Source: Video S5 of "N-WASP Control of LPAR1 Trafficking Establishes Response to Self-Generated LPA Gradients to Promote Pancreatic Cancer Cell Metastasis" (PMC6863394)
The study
The authors use cell lines from a mouse model of pancreatic ductal adenocarcinoma to study how the actin regulator N-WASP and proteins of membrane trafficking bear on cell migration, invasion and spread.

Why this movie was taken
It tests SNX18, an endocytic adapter (sorting nexin), in a chemotaxis assay. Both panels show 15N cells: N-WASP-deleted tumour cells (NKPC) re-expressing GFP-N-WASP. Left, control siRNA (siCTRL); right, a pool of siRNAs against SNX18 (siSNX18 pool). Cells sat on fibronectin-coated glass, were serum-starved overnight, then filmed in an Insall chamber with a 20% FBS (serum) gradient; those on the chamber bridge were tracked. The direction of the gradient in the frames is not stated. Images are greyscale transmitted light, with no fluorescent marker displayed. One frame every 30 min for 48 h (97 frames; the printed clock runs from 00:00:00 to 00:48:00, read as 48 h). The scale bar length is not given.

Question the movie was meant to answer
How do cells in each panel move in the serum gradient, and do the two conditions differ in direction or speed?

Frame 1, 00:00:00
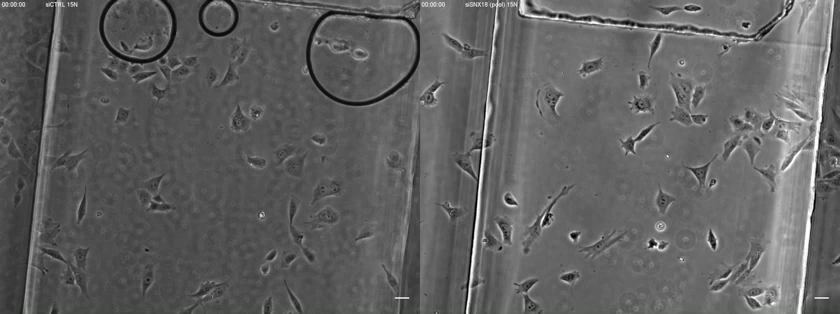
These are pancreatic ductal adenocarcinoma cells crawling on fibronectin, which they grip through integrins. Such cells normally advance by polymerising actin into a leading protrusion, holding it with new adhesions and retracting the rear. To chemotax, they must also compare receptor occupancy across the cell, and serum carries attractants such as the lipid LPA. N-WASP activates Arp2/3 to build branched actin, and in other cells it works at endocytic membranes. SNX18 bends membrane and binds N-WASP, so it could link actin assembly to receptor uptake or recycling. Both populations have GFP-N-WASP restored, so knocking down SNX18 asks whether N-WASP can support directed migration without this partner. A steering defect should reduce directionality, while a motor defect should reduce speed.

At time zero, cells in both panels are attached and mostly well spread, sparse across the bridge between the wells, with a few small groups. Many are spindle-shaped or multipolar with pointed extensions, and their long axes share no obvious direction. SNX18-depleted cells therefore still adhere and form protrusions, including a loose cluster near one bridge edge. One frame cannot reveal motion or gradient sensing, and what are probably trapped air bubbles in the control chamber may disturb the gradient locally.

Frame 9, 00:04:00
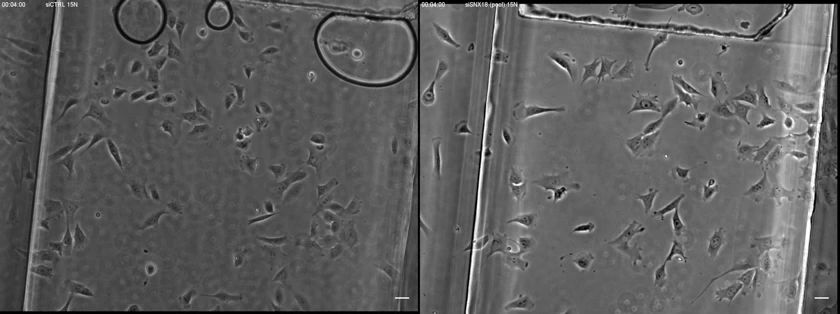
Cells in both populations are crawling and dividing, so SNX18 depletion has not abolished basic motility or proliferation. Over these four hours, controls spread out from the group beside the air bubble. Depleted cells near the bridge edge rearrange: several crawl out of the cluster, extending and withdrawing protrusions, while others barely shift. Individual paths look mixed. Controls show no net heading, while about 70% of the depleted cells that can be followed end nearer the edge beside their original cluster. That is a small sample and a modest bias, and the gradient may still be forming, so steering cannot be judged yet.

One depleted tripolar cell stays put for two hours, contracts by 02:30 and is two bodies by 03:00. It leaves a thin process that probably follows retraction fibres, along which a daughter re-elongates by 03:30. Another rounds by 01:30 and is a pair by 02:00. Divisions this soon probably come from cells already past G1, rather than from serum-driven re-entry. Division interrupts migration, so tracks from dividing cells could lower apparent speed or persistence.

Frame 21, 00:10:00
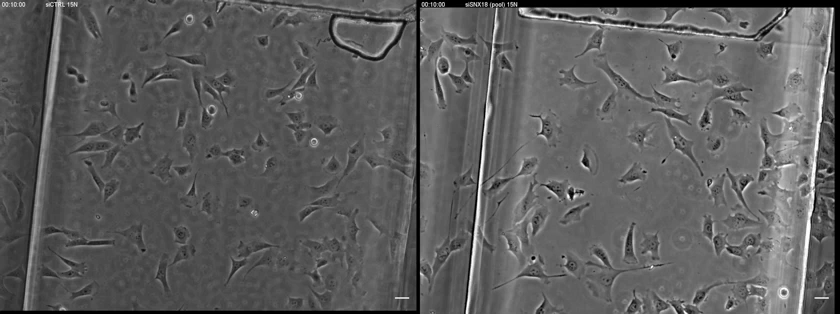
Both populations now move vigorously and with a shared bias, so SNX18-depleted cells complete the protrude-grip-retract cycle and still steer. In each panel about 70% of followed cells end nearer the same side of the bridge, in the depleted panel the side of the original cluster. The net drift, just under 1% of the bridge width per hour, is small beside a path speed near 3% in both, so single paths still look wandering. A serum response is the likely cause, though the gradient direction is not stated.

At the opposite edge other depleted cells probably crawl in from beyond it, since several span that edge by 10:00 and one heads inward trailing a long thread back to it. Individuals also go the other way.

Rear release is the step that visibly lags. One depleted cell heads for this opposite edge with a long tail at 05:00; by 06:00 its body has moved on, and a thin remnant persists until about 09:00. The tail probably tore because integrin adhesions outlasted myosin-driven pulling. Controls also form long tails, so this cannot be assigned to SNX18 loss.

Division continues: a depleted cell rounded at 08:00 is replaced by two adjacent spindle-shaped cells, probably its daughters, at 09:00. The control bubbles shrink, two vanishing, so local gradient disturbance may be changing.

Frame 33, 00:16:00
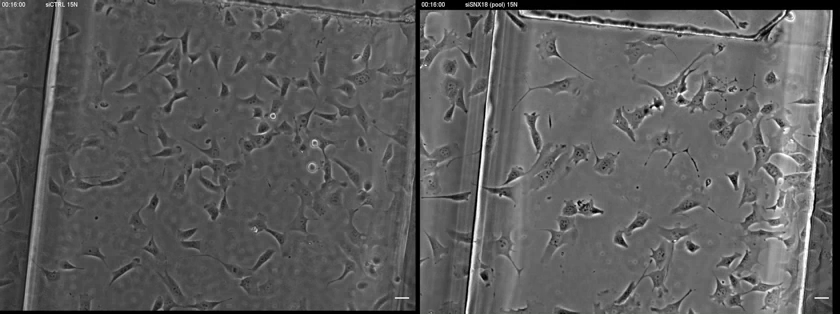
SNX18-depleted cells keep steering: between 10:00 and 16:00 nearly four in five followed cells end nearer the bridge edge beside the original cluster, and that edge is now clearly the more crowded one, with more cells overlapping or touching. The edge where cells were entering at 10:00 gains little. Single cells still turn and change shape between hours, so this is a biased wander rather than a straight march. Arrival, retention at the edge and division probably all contribute. Controls drift toward the corresponding side more weakly and stay scattered across the bridge. Losing SNX18 has therefore not visibly removed directional bias in this chamber.

Mitosis explains one dramatic change of shape. A multipolar depleted cell is a refractile sphere with four beaded arms at 11:00 and two compact bodies at 11:30, one near the tip of an arm and one below. The lower body is a crawling cell by 12:00–12:30, while a branched remnant stays until 16:00. The arms are probably retraction fibres left on fibronectin as the cortex rounded. A second cell contracts among beaded strands at 14:00–15:00, where division, detachment and death cannot be told apart.

The last large control bubble disappears by 16:00, removing one possible local disturbance of the gradient.

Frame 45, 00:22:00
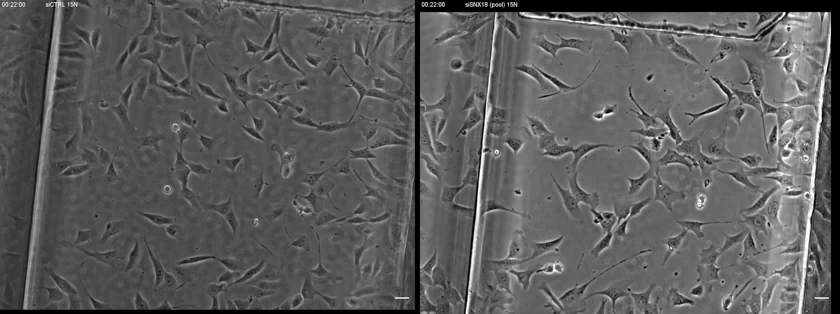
Crowding now constrains migration among the SNX18-depleted cells. They still crawl and change shape between hours, but by 21:00–22:00 many in mid-bridge touch end to end, bordering rounded cell-free spaces. Their concave free edges are what myosin tension produces between fixed adhesions. Such contacts probably deflect or slow cells, and could lower persistence without any fault in gradient sensing. At the crowded bridge edge, cells overlap and some become rounded and refractile. Controls are also denser and often elongated, but remain more dispersed. Both populations still drift toward the side that is filling, now more weakly: about 60% of followed cells end nearer it, too slight to see in a single path.

Refractile doublets in both panels at 22:00 are probably recent divisions, so proliferation likely adds to the crowding, although loosely attached cells can look similar.

Slow rear release recurs: one depleted cell's long curved tail keeps roughly the same course from 19:00 to 21:00, and a similar process is still there at 22:00. Beaded remnants elsewhere last until about 21:00, consistent with membrane still anchored to fibronectin.

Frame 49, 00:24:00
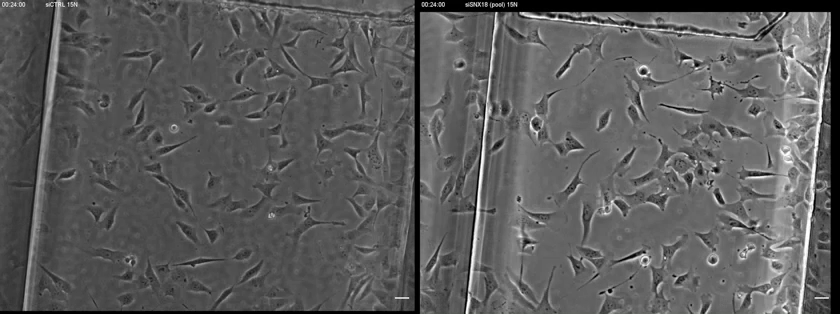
Cytokinesis in the SNX18-depleted population supports the earlier reading that refractile doublets are dividing cells. A mid-bridge doublet at 22:00 has become two compact daughters joined by a thin strand by 22:30, probably a midbody bridge or a stretched adhesive tether. By 23:00 they are apart: one reaches the neighbouring cluster, while the other stays compact, then elongates toward other cells by 24:00. SNX18 loss therefore does not prevent this cell from separating its daughters, which pull apart within about half an hour, probably using their own traction. A spread cell nearby rounds up between 23:30 and 24:00, probably entering mitosis.

The end-to-end contacts described at 22:00 prove temporary. The arcs of cells around the open spaces break up as their members reshape and crawl off, though one tight cluster with refractile debris persists. Crowding therefore probably interrupts migration rather than locking cells in place. Controls also keep repositioning. Both populations retain a slight net drift toward the crowded side, which individual headings hide.

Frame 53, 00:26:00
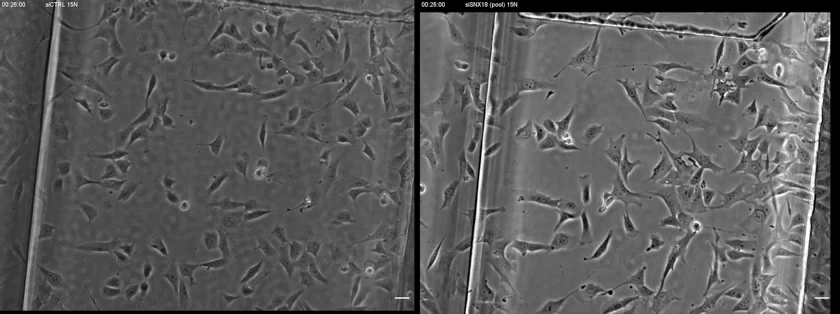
Mitosis is now briefly taking several SNX18-depleted cells out of migration. Near the crowded bridge edge, three cells are rounded and refractile at 25:00. By 25:30 two of these sites hold compact pairs, and the third probably also divided, judging from the two cells there. By 26:00 pointed cells again occupy this area, so daughters probably regain adhesions and polarity within about half an hour. A control cell rounded at 25:30 is likewise a doublet at 26:00, giving no sign that SNX18 loss slows this step. Overnight starvation followed by serum could partly synchronise divisions, but these are too few to show it.

A star-shaped depleted cell with beaded arms stays anchored throughout while others crawl up against it, suggesting failed retraction or deterioration. Controls also line up end to end by 25:30, so such contacts are not specific to depletion. The earlier drift toward the crowded side is no longer detectable in controls, but a weak one remains in depleted cells. In this type of chamber gradients stay nearly stable for about 24 hours (PMC3001854), so the cue may be weakening.

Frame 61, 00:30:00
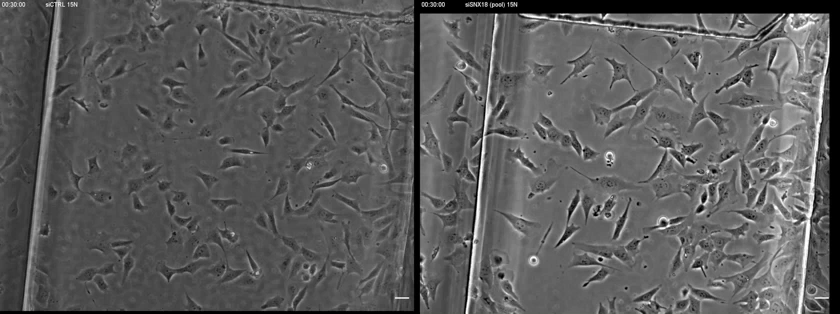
SNX18-depleted cells keep exchanging neighbours and dividing, so N-WASP-restored cells still lack neither traction nor cytokinesis. The star-shaped cell that I read as failing at 26:00 was apparently only slow. It shifts modestly toward the crowded edge by 27:30 and stays spiky until about 29:30, and elongated cells occupy the spot at 30:00. If it is among them, its adhesions eventually released and it regained polarity.

On the crowded side, a refractile depleted doublet at 29:30 gives way to a dark, compact pair by 30:00, consistent with daughters beginning to re-attach within half an hour. Several controls are rounded at 27:30 and fewer by 28:30, so brief mitotic pauses probably interrupt tracks in both populations.

One mid-bridge clump of refractile bodies barely moves as neighbours pass, probably dead or poorly spread cells. Depleted cells remain densest toward the crowded edge, especially its lower half. Controls are more loosely spaced but also denser toward the corresponding side. Spindle axes point many ways in both. Net drift is now absent in controls and weak in depleted cells, so neither shows a steering defect specific to SNX18 loss.

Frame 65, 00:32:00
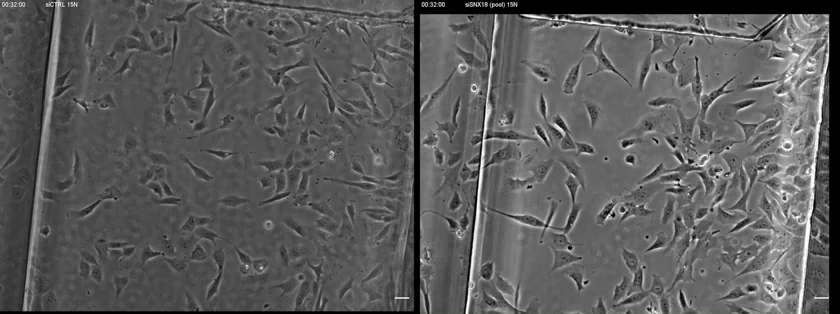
SNX18-depleted cells near the crowded edge align with their neighbours. A shared oblique axis is already detectable at 30:00 and is more obvious by 31:30–32:00, when several spindle-shaped cells lie side by side, pointing obliquely toward the edge. Dense spindle-shaped cells in other cultures align by contact, so packing probably explains this at least as well as gradient sensing; axis alone does not show which way a cell travels. Controls keep rearranging in a looser arrangement. Neither population shows a clear net drift in these two hours, which also favours packing.

Daughters regain polarity at variable rates, which qualifies the half-hour estimate from earlier divisions. One mid-bridge depleted cell is refractile at 30:00–30:30 and apparently divides around 31:00. The compact pair seen at 31:30 has barely spread by 32:00, probably because adhesions are still being rebuilt.

Toward the sparser edge, a thin straight process shortens after 31:00 but persists at 32:00, even as another cell stretches across it, consistent with slow adhesion release.

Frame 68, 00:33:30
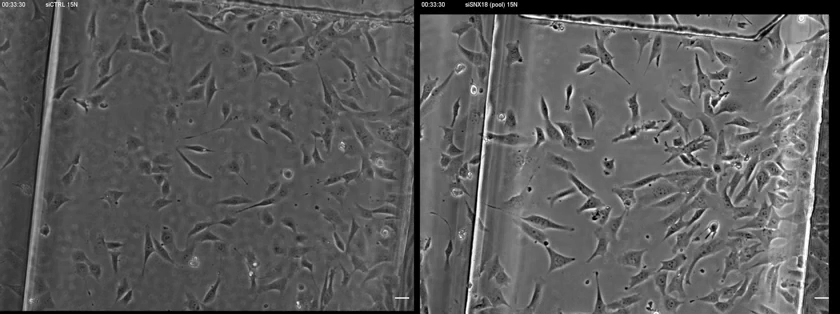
SNX18-depleted cells go on packing side by side near the crowded edge, keeping their shared oblique axis. One broad cell on the mid-bridge side of the packed spindles, spread at 33:00, is contracted and refractile by 33:30, with short beaded strands and a fragment where it had lain. Cortical rounding for mitosis, with retraction fibres left on fibronectin, probably explains this, though torn adhesions or detachment would look alike in one frame.

Protrusion shape changes quickly too: a broad, thin lamella with a smooth curved margin fans out at 32:30 and is no longer distinct at 33:00. Depleted cells can therefore make wide protrusions, probably on branched actin, though N-WASP's part cannot be seen here.

A spread mid-bridge cell at 32:30 is a rounded doublet at 33:00 and two elongating cells at 33:30, confirming that daughters can repolarise within half an hour. Controls keep repositioning, with no net drift toward either edge.

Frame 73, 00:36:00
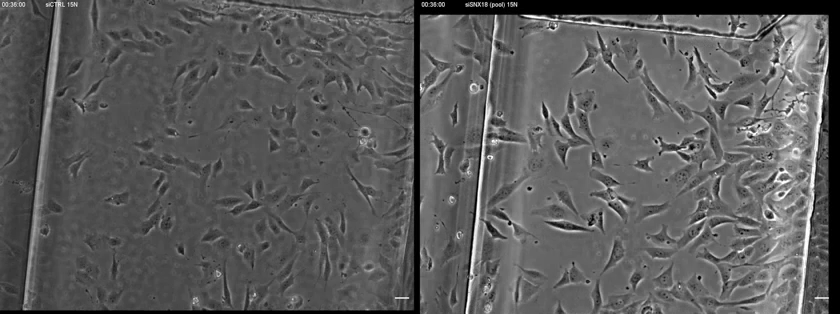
Mitosis and loss of adhesion are both loosening the SNX18-depleted crowd. The side-by-side spindles of 33:30 become broader and less ordered from 34:00, while their common axis swings from oblique toward perpendicular to the edge by 36:00. Such turning fits shifting contacts rather than a fixed serum-directed axis.

The refractile cell of 33:30 is lobed at 34:00 and two dark bodies at 34:30, supporting division. A spread cell toward the sparser edge rounds by 34:00, stays rounded at 34:30, is a compact dark group at 35:00 and is replaced by spreading cells at 35:30. It probably spent at least half an hour in mitosis before its daughters rebuilt adhesions.

Other contractions look different. A long cell with knobbly margins shortens into a refractile, irregular body around 35:00–35:30 and keeps beaded arms at 36:00. Nearer the edge, a beaded, branched remnant and a blebbed-looking body appear between 35:30 and 36:00. Both probably reflect detachment or death on fibres still bound to fibronectin. Controls also show a refractile cell with beaded strands by 35:30–36:00, so SNX18 loss need not be the cause.

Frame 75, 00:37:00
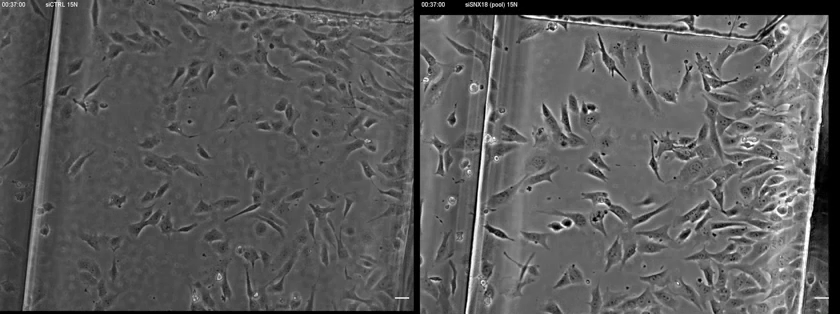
Mitosis and packing proceed together among SNX18-depleted cells. Two spread cells on the sparser side of the bridge, one of them among a small group of spindles, are rounded by 36:30 and replaced by compact pairs at 37:00, so each probably completes division within the hour. Nearer the crowded edge, a rounded cell becomes a doublet at 36:30. Another compact pair there gives way by 37:00 to elongated cells, consistent with rapid re-adhesion of daughters.

By 37:00 many depleted cells lie side by side again, with their common axis closer to perpendicular to that edge than at 32:00. Controls in their denser corner also align obliquely, which favours packing as a contributor, though a gradient response is not excluded. Axis still does not give heading, and cells in neither panel show net drift toward the edge in this hour.

The beaded branches near the depleted edge largely clear by 37:00, and the control's strands fade by 36:30, probably as their last adhesions release. A refractile body remains in the depleted crowd.

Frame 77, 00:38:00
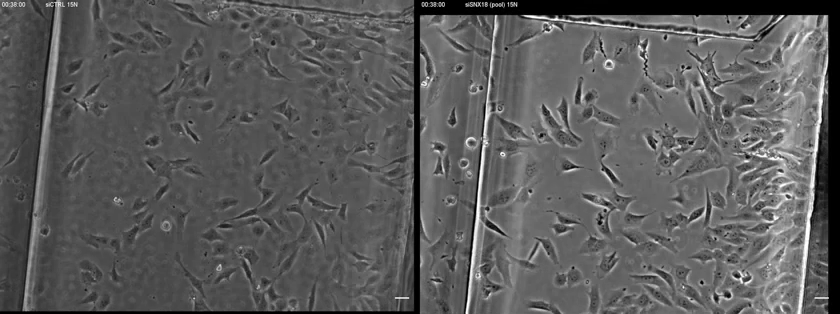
Several SNX18-depleted cells abruptly lose their spread shape, while neighbours keep migrating. Two long cells in the upper mid-bridge are still extended at 37:30. By 38:00 one is a round, refractile body beside a beaded strand, as expected when the cortex rounds for mitosis and leaves retraction fibres on fibronectin. The other leaves only a slack zigzag strand, and in the crowd a long spindle likewise gives way to a knobbly, refractile strand. Slack strands suggest that tension collapsed while adhesions still held the processes. For these two, tail release, detachment or death are all possible.

A small, spiky control cell also shrinks to a refractile remnant by 38:00, so SNX18 loss need not be the cause of such contractions.

The compact depleted pairs seen at 37:00 become spreading cells by 38:00, so daughters still rebuild adhesions, and a new compact pair appears lower in the crowd. A control cell stays rounded from 37:30 to 38:00, probably in mitosis. Side-by-side packing persists near the depleted edge, without revealing a common heading.

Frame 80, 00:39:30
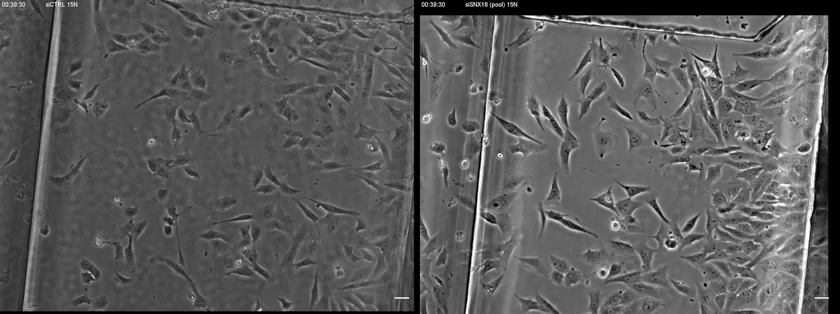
Mitotic rounding, not death, best explains some of the beaded strands among SNX18-depleted cells. A broad mid-bridge cell, still spread at 38:00, is a refractile sphere beside a beaded strand at 38:30, two compact bodies at 39:00, and apparently spreading cells by 39:30. The strand is probably retraction fibre, left on fibronectin as the cortex contracted. The round body in the upper mid-bridge at 38:00 follows the same course: it gives way to a dark, compact group at 38:30, and spindle-shaped cells occupy that area by 39:30.

Not every contracted cell follows this course. A spiky cell nearby keeps blunt arms until 39:00 and only partly re-spreads by 39:30, so slow adhesion release or stress remains likely there. Three other depleted cells are rounded lower down at 39:30.

Attachment is failing in some controls. On their sparser side, several cells turn refractile between 38:00 and 39:00 and sit unmoved at 39:30, one already a remnant at 38:00. Other controls keep repositioning, and toward their denser side share a loose oblique axis by 39:30. Depleted spindles roughly perpendicular to the crowded edge extend further inward, consistent with packing.

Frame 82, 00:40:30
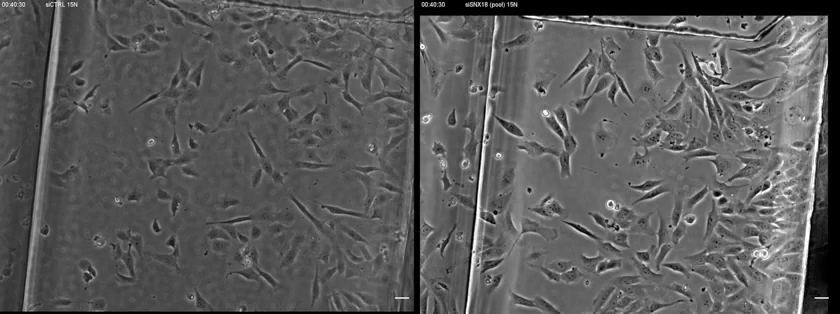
Several SNX18-depleted cells complete division within this hour, so mitosis is again adding cells to the crowd. At its inner margin a cell is a refractile sphere at 40:00 and two compact, dark bodies by 40:30. Nearer the edge, a rounding cell beside a beaded strand becomes a doublet while the strand remains. This again fits retraction fibres keeping a mitotic cell anchored to fibronectin. Another doublet there at 40:00 gives way to flatter cells by 40:30, probably re-spreading daughters. A spindle-shaped cell just inside the crowd rounds up in the same half hour, probably entering mitosis.

At the sparser edge, a depleted cell spreads a broad lamella toward mid-bridge by 40:30, trailing a thin tail, so wide protrusion and slow rear release coexist in it. Spindles stay packed side by side near the crowded edge. Controls reposition, some becoming long and thin; those toward their denser side share a loose oblique axis, while the refractile ones on the sparser side do not move. Neither population shows net drift toward its crowded side now, so local proliferation and retention are the likelier sources of further crowding.

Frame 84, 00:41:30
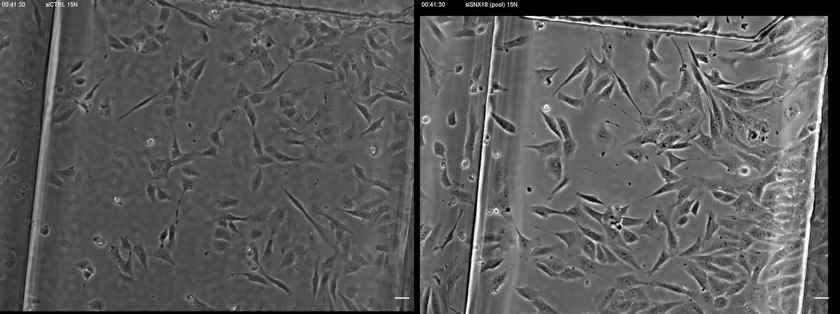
Division and re-adhesion are proceeding quickly in the SNX18-depleted crowd, so N-WASP-restored cells still rebuild their shape without this partner. The rounded cell just inside the crowd at 40:30 is two compact, dark bodies by 41:00, and these are elongating by 41:30. This confirms my guess that it was entering mitosis. Nearby, the dark pair from 40:30 flattens by 41:00, and the bright doublet near the edge has given way to spread cells by 41:30, probably as daughters form new integrin adhesions. A broad cell beside the open space becomes a refractile sphere between 41:00 and 41:30, probably the next to divide.

At the sparser edge, the broad lamella is no longer distinct by 41:00, while a thin process persists at 41:30, again suggesting that protrusions turn over faster than rear adhesions.

Two compact controls also elongate between 41:00 and 41:30, beside a beaded strand reaching a spread neighbour, while the refractile controls on the sparser side stay where they were at 39:30. Depleted spindles remain packed along the crowded edge; controls keep a loose oblique axis toward their denser side and mixed axes elsewhere. No net drift appears in either panel.

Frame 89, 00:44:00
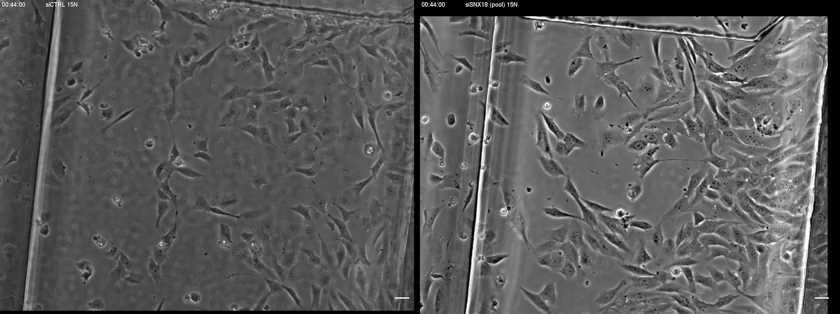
Mitosis keeps feeding the SNX18-depleted crowd, while traction and contact reshape its inner margin. The sphere beside the open space at 41:30 is replaced by compact, dark bodies by 42:00, and elongating cells occupy the site by 42:30, confirming that it was probably about to divide. Three more refractile round bodies appear near the edge at 43:00. Flatter cells occupy most of that area by 44:00, though one body is still rounded, so the pace varies.

A spindle-shaped cell at the crowd's margin is stretched across the gap at 43:00. By 43:30 a long, taut thread spans the space behind a body that has merged with the crowd, and it persists at 44:00. It is probably a tail whose adhesions have not released.

The mid-bridge space widens locally as cells line its border end to end, but cells show no net movement toward the crowd in either panel, so this is probably local rearrangement under contact and tension. Controls are also denser toward the corresponding side. On their sparser side several refractile bodies have stayed in place since about 39:00, far longer than the divisions followed here, so poor attachment or death is likely.

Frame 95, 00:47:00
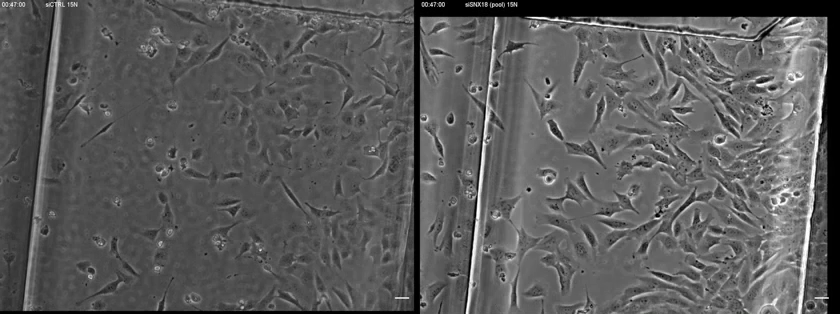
SNX18-depleted cells are still dividing and releasing old adhesions, and cells have partly moved back into the space the crowd bordered. One cell in the upper crowd is spherical from 45:00 to 45:30, two compact bodies at 46:00 and elongating daughters by 46:30, so mitosis lasts about an hour while repolarisation takes about half that. Nearer the edge, a sphere at 46:30 is a doublet by 47:00, and more rounded cells gather lower down, probably also dividing.

The taut thread at 44:00 is only a short remnant at 44:30 and gone by 45:00, as expected when a tail's last adhesions release or it breaks.

Spread cells occupy much of the mid-bridge space by 47:00, without any net drift toward the crowded edge.

More controls turn refractile and clump in the sparser half of their bridge from about 44:30 to 47:00, beside bodies that have not moved since about 39:00. Loose attachment or death is more likely than mitosis. Spread controls toward the denser side keep repositioning.

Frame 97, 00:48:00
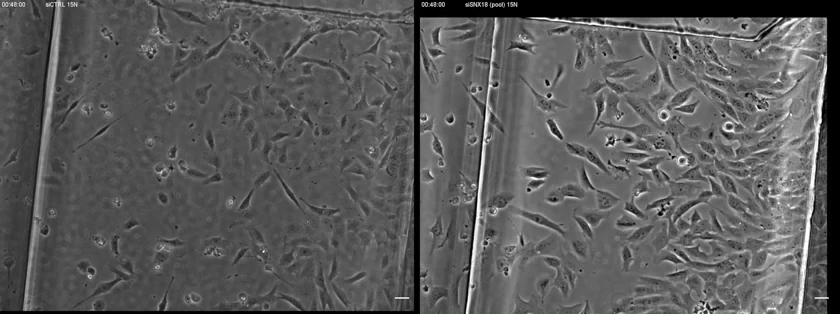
SNX18-depleted cells end the movie still dividing and crawling, so losing this partner has not visibly stopped N-WASP-restored cells from completing cytokinesis or rebuilding polarity. A refractile depleted cell on the sparser side of mid-bridge at 47:00 is replaced by two compact, dark bodies at 47:30 and two flattened, parallel daughters by 48:00. The rounded cells near the crowded edge lose their bright outlines by 47:30 and flatter cells occupy the sites, supporting my guess that they were dividing. Three new spheres appear in the inner crowd by 48:00, probably entering mitosis.

Spindles lie side by side, roughly perpendicular to that edge. Some controls still reposition, while several refractile clumps persist unmoved, favouring poor attachment or death over mitosis.

Both populations finish densest toward the same side. Net movement toward it is absent in the last hours, so this density was probably seeded by the earlier drift and then built up by division and retention. The movie shows preserved motility and no visible loss of directional bias after SNX18 depletion; one chamber per condition cannot exclude a smaller difference.

